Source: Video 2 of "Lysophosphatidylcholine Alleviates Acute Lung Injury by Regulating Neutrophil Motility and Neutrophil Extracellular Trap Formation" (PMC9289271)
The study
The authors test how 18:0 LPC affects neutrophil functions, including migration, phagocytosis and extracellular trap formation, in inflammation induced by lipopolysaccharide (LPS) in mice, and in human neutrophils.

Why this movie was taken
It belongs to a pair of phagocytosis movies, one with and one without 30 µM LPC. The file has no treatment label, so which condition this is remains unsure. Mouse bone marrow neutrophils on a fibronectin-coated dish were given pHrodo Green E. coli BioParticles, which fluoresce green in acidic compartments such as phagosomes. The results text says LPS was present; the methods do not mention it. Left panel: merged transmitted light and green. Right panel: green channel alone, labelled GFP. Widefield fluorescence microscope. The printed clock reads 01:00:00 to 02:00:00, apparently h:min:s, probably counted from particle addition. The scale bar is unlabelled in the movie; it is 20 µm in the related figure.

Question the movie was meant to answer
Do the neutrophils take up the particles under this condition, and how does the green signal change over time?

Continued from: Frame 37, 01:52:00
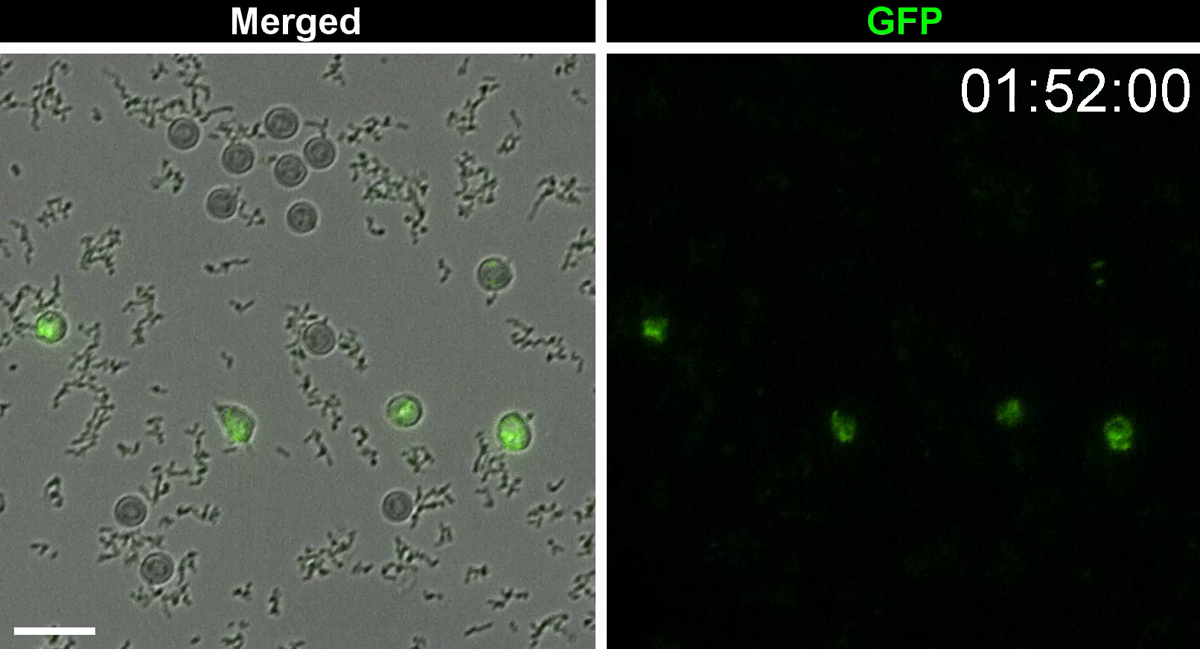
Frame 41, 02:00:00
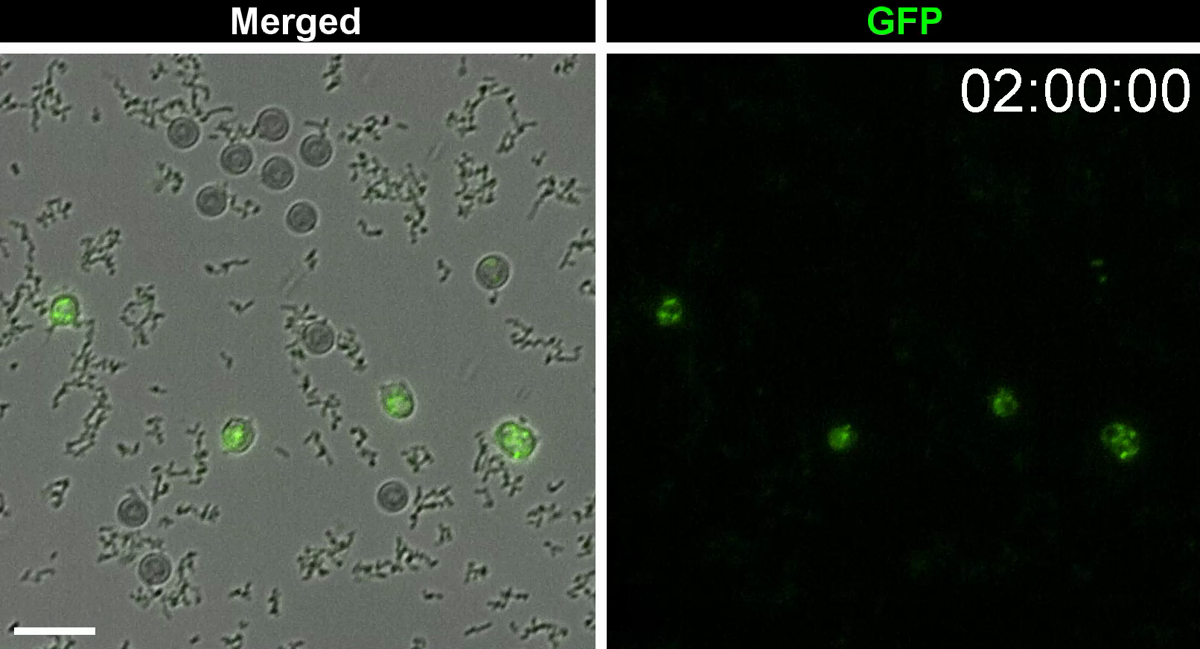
By two hours phagocytosis remains confined to a minority: four of about sixteen neutrophils are strongly pHrodo-positive, one round cell keeps its two weak puncta, and no new cell has joined them since 01:28. Within the feeders the signal has not stopped rising: the most recently fed cell gains about a fifth in these eight minutes as it becomes irregular again, and the others end 5–11% higher. The central loaded cell, now near the field's edge, did not stay paused. It crawls roughly 13 µm in all, reversing direction after 01:54, and its compact signal opens into several distinct puncta by 01:56. Its phagosomes therefore stayed separate while packed together.

The brightest cell likewise spreads, becoming larger and ragged with dispersed phagosomes, and the lower cell loses its pointed extension and compacts. Rounding is thus a reversible pause in motility.

Dark round cells still drift beside prey, suggesting that activation or adhesion limits uptake. Bacterial clumps untouched by cells also rearrange, so disappearing prey alone does not prove engulfment. The untreated movie of the pair also ends with four strongly labelled cells, among about twenty, on roughly twice as much prey, so these two fields show no clear LPC effect.

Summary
Neutrophils crawl to bacteria, bind them, wrap them in actin-driven membrane and seal them into phagosomes; pHrodo reports only the later acidification. These cells had received LPC, according to the opening title. At 01:00 one cell held bright puncta, and a few others had faint signal. Three more became strongly positive in turn: one crawled into a clump and doubled its signal between 01:02 and 01:06, one gained several puncta by 01:14, and one crawled into a bacterial string and showed a spot at 01:26–01:28. No further cell joined them, apart from a labelled cell that straddled the field's edge from 01:06 to about 01:40. All four kept brightening, unevenly, to 02:00 while alternately crawling, spreading and rounding, so feeding did not end motility and acidification went on for half an hour or more. At 02:00 about eleven of sixteen cells were still dark and round, many beside prey. Poor adhesion or activation probably limits uptake more than prey supply does. Engulfment itself was rarely resolved; it is inferred from prey disappearing under cells and signal later moving with them.

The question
Largely answered for this field. Some neutrophils do take up particles: puncta travel with the cells, while clumps outside stay nearly dark. Strongly positive cells rise from one at 01:00 to three by 01:22 and four by 01:46, still four at 02:00. Within each cell the total signal keeps growing: about 3.5-fold in the central cell and 2.5-fold in the brightest from 01:08 to 02:00, threefold in the lower cell from 01:22, and more than twofold in the last feeder from 01:38. The round cell with two puncta stays nearly constant, so the rise is not an imaging drift. Phagosomes crowding or spreading changes the pattern, not this total. Dark cells may contain unacidified prey, so uptake could be underestimated. The untreated movie of the pair also has four strongly labelled cells at 02:00, among about twenty, all already carrying some signal at 01:00, and of similar brightness. Its prey is about twice as dense and each condition is one field, so no LPC effect can be claimed from the pair.

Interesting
First, neutrophils split into motile feeders and round non-feeders. One round cell stays ringed by bacteria for the hour yet dark, suggesting that contact is insufficient without activation or adhesion. The split is clear, its cause uncertain; other work on bone marrow cells also reported both alkaline and more acidic phagosomes (PMC4401748), so some dark cells could hold alkaline prey. Viability, maturity and integrin-activation markers, plus a stronger activating stimulus, would test it.

Second, signal in the last feeder rises for over thirty minutes, with only a brief lull at 01:42–01:46, and climbs again at 01:46–01:50 with no visible new prey. Its phagosomes may acidify in sequence, or deepen in acidity as oxidase activity wanes. I am confident of the rise, less of the cause. Combining pHrodo with a pH-insensitive particle dye, with oxidase or proton-pump inhibitors, would separate uptake from acidification.

Third, loaded cells leave bacteria behind, appear to carry them on their rims, and at 01:46 one had apparently shoved a clump aside rather than eating it, perhaps because binding outpaces engulfment or clumps are hard to swallow. Carriage is probable, the reason a guess. Outside-only bacterial staining, confocal imaging and dispersed particles would test it.

